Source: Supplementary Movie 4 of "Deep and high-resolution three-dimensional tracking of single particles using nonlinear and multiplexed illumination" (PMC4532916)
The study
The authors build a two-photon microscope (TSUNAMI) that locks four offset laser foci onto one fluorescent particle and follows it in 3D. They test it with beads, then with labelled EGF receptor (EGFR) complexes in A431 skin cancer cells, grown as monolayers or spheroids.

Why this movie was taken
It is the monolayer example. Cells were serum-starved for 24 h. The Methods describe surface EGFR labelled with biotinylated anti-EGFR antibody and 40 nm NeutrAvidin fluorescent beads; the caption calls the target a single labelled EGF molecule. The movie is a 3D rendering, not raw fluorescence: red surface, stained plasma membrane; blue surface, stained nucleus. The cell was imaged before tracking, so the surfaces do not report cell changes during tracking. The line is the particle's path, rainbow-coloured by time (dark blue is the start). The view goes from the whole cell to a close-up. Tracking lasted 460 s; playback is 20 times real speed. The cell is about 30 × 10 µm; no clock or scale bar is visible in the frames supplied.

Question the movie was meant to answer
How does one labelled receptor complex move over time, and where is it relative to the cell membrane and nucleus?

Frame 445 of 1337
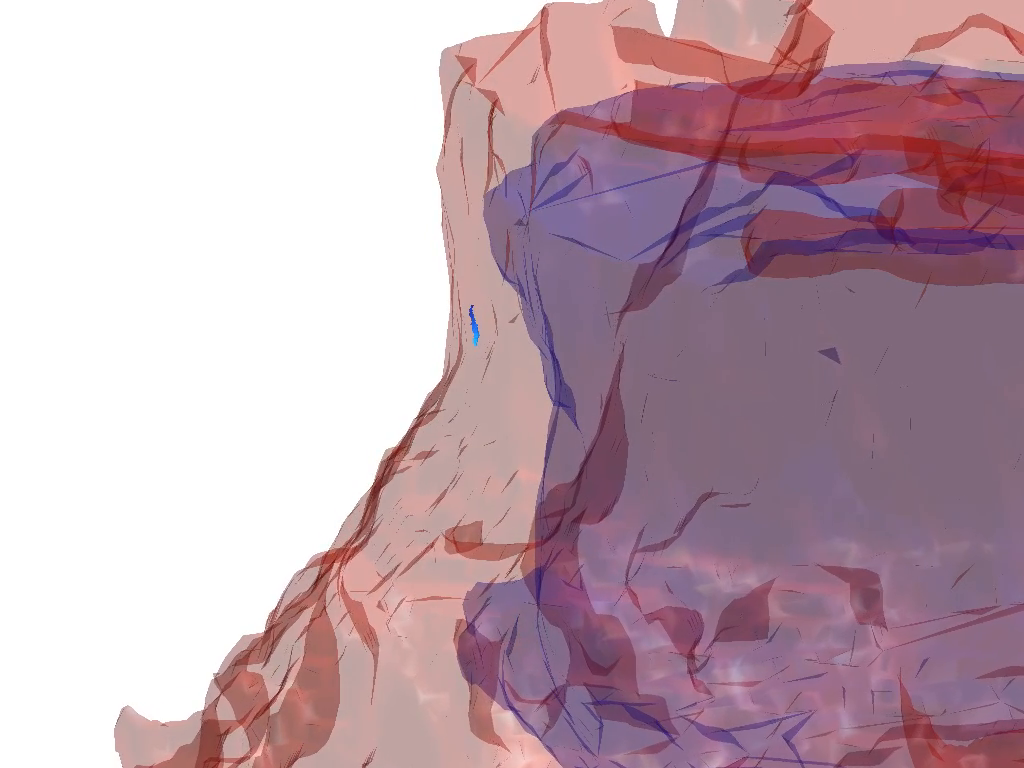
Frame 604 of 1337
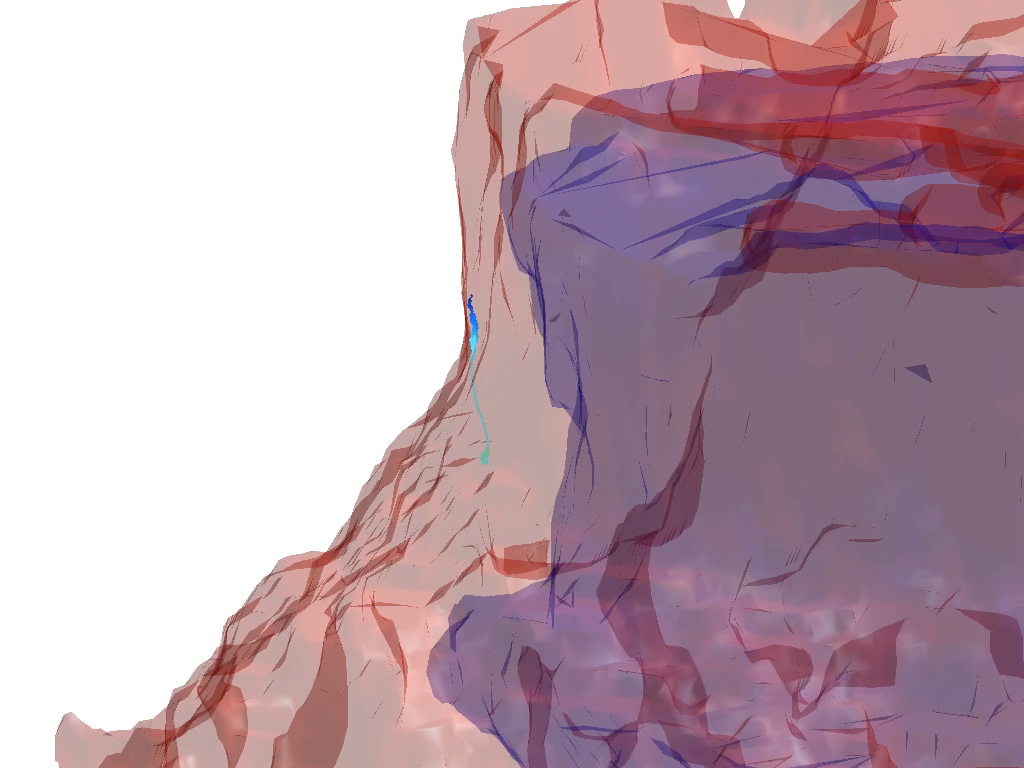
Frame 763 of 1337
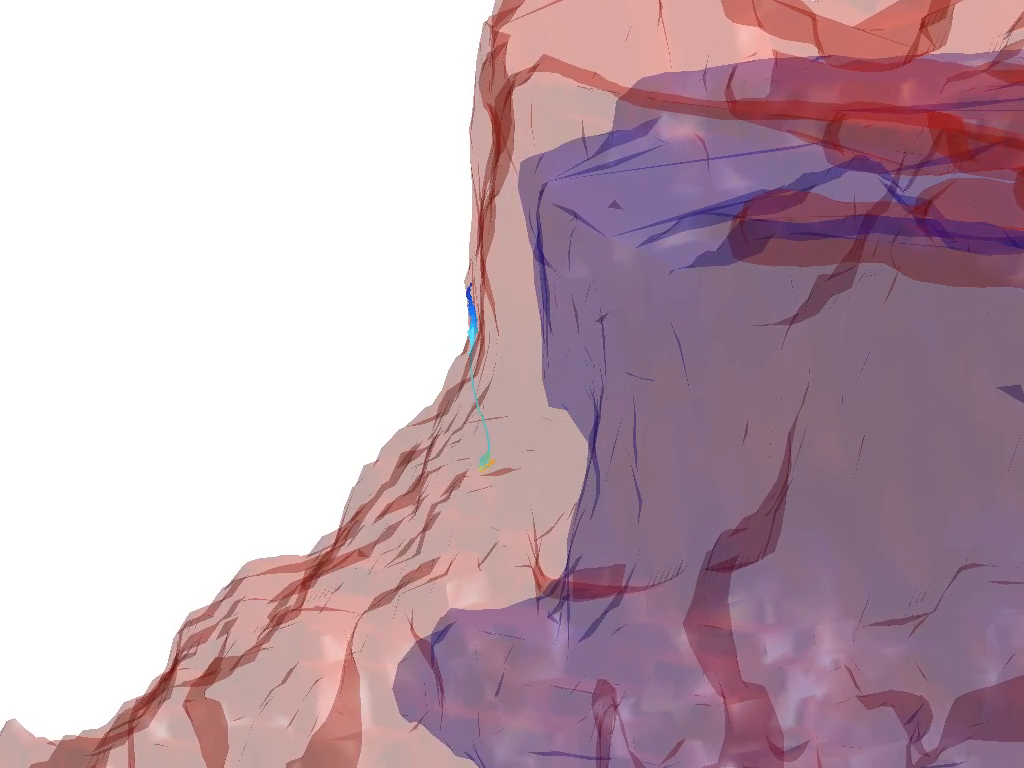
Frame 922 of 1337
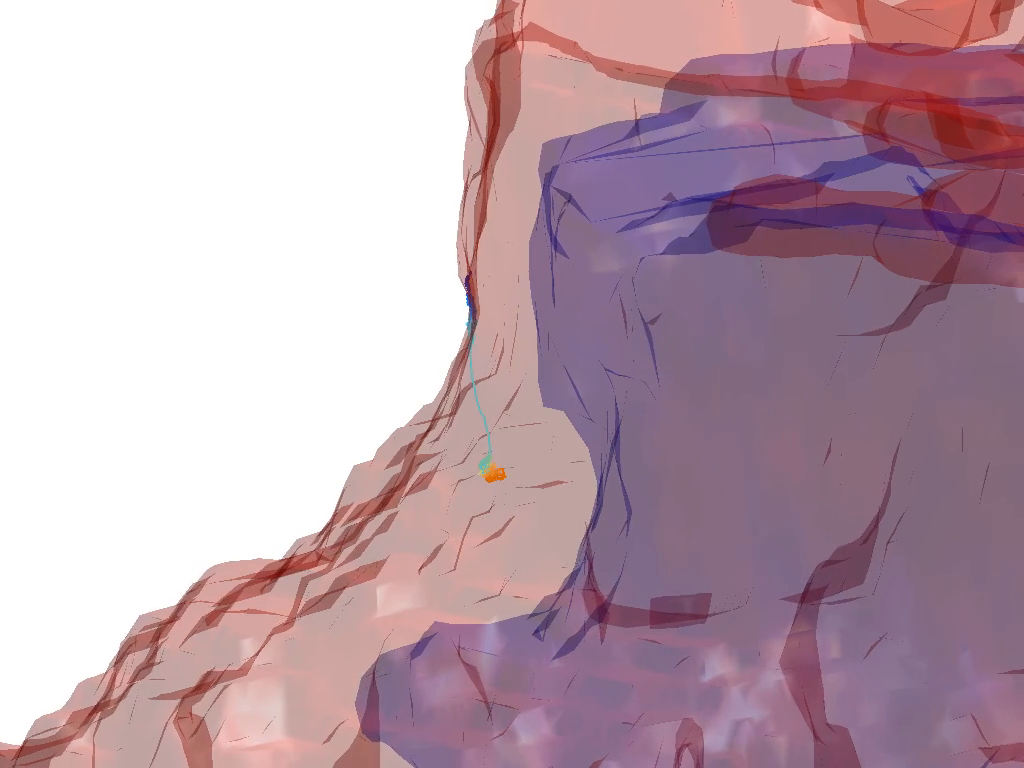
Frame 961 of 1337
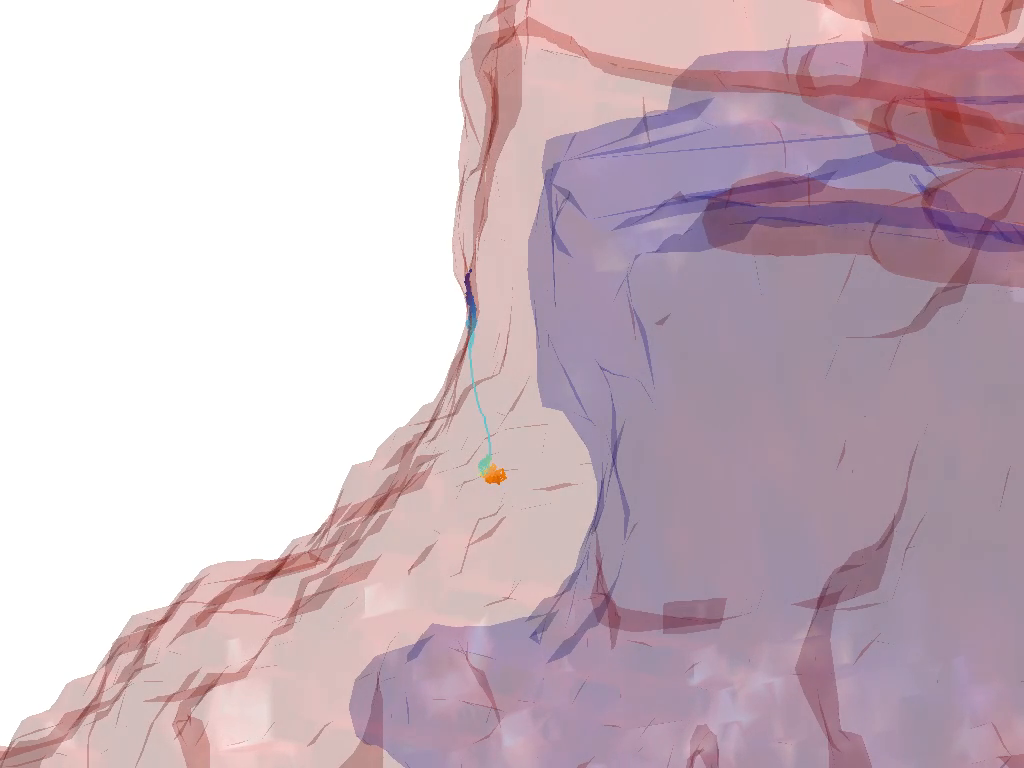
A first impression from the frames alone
Creep and run are almost purely vertical, so axial drift and a focus jump need excluding. Seen: the path stays nearly upright as the view rotates (frames 1045, 1072, 1154, 1263 and 1336). Total sideways displacement is only about an eighth of the vertical one. The creep also slows with time. Inference: if the scene's vertical is the optical axis, decelerating creep could be focus or stage settling, and a fast axial step could be a mechanical or control event. The notes consider cell drift but do not point out that nearly all the motion lies along the axis where such drift would be hardest to spot. Against this, the path shows little further vertical drift during the long confinement, and the run is several seconds of traced motion rather than an obvious gap. Real basal transport along vertically arranged microtubules would look the same.

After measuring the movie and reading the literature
Receptor path runs along the microscope's focus axis
One labelled receptor moved almost only along the microscope's focusing direction; its fast run is probably real transport, but its slow creep is what a settling sample would also give, and no control shown can tell the two apart.

The deciding tests are missing: no reference bead was tracked beside this cell, and the raw piezo, error and photon signals are not published. What follows concerns one path in one monolayer cell.

The observation holds. A receptor complex at the side of a skin cancer cell creeps, runs about 1.3 um, then jitters in place, and Figure 3d labels the direction as z, the axis driven by the objective piezo. Turning the view moves the blue-to-orange vector only +/-27 px sideways against 186 px of height. The same test on Movies 5 and 6 shows large sideways swings. By phase, the creep is the most axial, 42 px down to about 4 sideways; after the run, sideways and downward motion are similar.

The run is probably biology (about 78%). It has intermediate positions and bends sideways. A similar run in Figure 4d is mostly lateral, and the authors state none in 30 inhibited trajectories, of which one is plotted. Of the first reader's refuting tests, only this one similar run in another direction was available; the bead test was not. The path also lies beside a near-vertical wall, an ordinary reason for a vertical direction. What drives the run is untested.

The creep is undecided. It slows from about 6.8 to about 3.3 nm/s, mostly in the first minute. An exponential fitted before the run predicts about 0.20 um of descent after it; the rotation average gives about 0.22 um, though single views range from 0.16 to 0.30. That is what settling would give, and slides went straight to the microscope and received EGF medium. Supplementary Figure 13c also starts with a steep slow descent, so 2 of 4 plotted uninhibited paths go well down, and an azide-treated complex still moved 600 nm.

Against settling, an agarose bead shows no one-way drift over 350 s, the slow phase in Figure 4d goes down and returns, and Supplementary Figure 14c does not descend steadily. None is a freshly mounted monolayer. The paper's '~0.4 um/s' does not help: over 150 s it would make 60 um against 0.8 um net, so it reflects step-to-step jitter.

The paper plots the vertical path without comment and allows that objective motion is not completely ruled out. Later 3D work used a focus lock and found directed motion mostly lateral. The concern is sound but familiar: a caution about one example track, not a new finding.

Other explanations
A) Axial settling or thermal drift made the creep: about 50%, evidence above.
B) A stage, focus or controller step made the run: about 12%. For: mostly axial, single event, cause untested. Against: sideways bend, lateral run in Fig. 4d, no fast runs reported in inhibited cells. The remaining 10% or so is the cell, membrane or particle moving in some other way.
C) Cell or membrane retraction after EGF carried the complex down: inside the 45% for real descent. Surfaces were imaged before tracking, so this movie cannot test it.
D) Scene vertical is not the optical axis: excluded by the z label in Fig. 3d.
E) Poorer z precision: scatter about 35-53 nm in z against 5-12 nm in xy. It widens the track but gives no one-way 2.4 um path.
F) A steep side wall sets the direction: the path lies on or beside a near-vertical wall in the last frame. Explains a vertical path without drift, not tested further.

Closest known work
Nearest: PMC4532916 (opened), the source, plots the same z path. Left as new: only the split of slow axial creep from drift, and that the printed 0.4 um/s is not net motion. Neither is a biological finding.
PMC9035719 (opened, passages): 3D tracking of endocytic cargo in A549 cells. Directed motion mainly lateral, five times faster than axial; a 940 nm focus lock prevents vertical drift. Same: endocytic cargo in 3D. Differs: later stages, drift controlled. It counts somewhat against a mostly axial run being typical.
PMC3447934 (opened, passages): EGF quantum dots in A549, directed phases along microtubules, under 3% of trajectories. Same kind of run; no axial question.
PMC8655078, PMC11831467 (search results only, not opened): drift is a known microscopy problem with standard remedies.

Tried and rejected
Hue alone for z during playback: overlay colours distort it, so tip position with zoom correction was used. A check tip values after 150 s fail because the mask loses the thin line; not used. Single-view post-run descent varies 0.16-0.30 um because camera tilt mixes in sideways motion; replaced by the rotation average. A check returned nothing and was rerun as 44. Tilted rendering axis: rejected by Fig. 3d. Agarose bead as full disproof of drift: rejected. Movies 1-3 not opened: bead tests of 43 s or less by their captions, too short for slow drift.

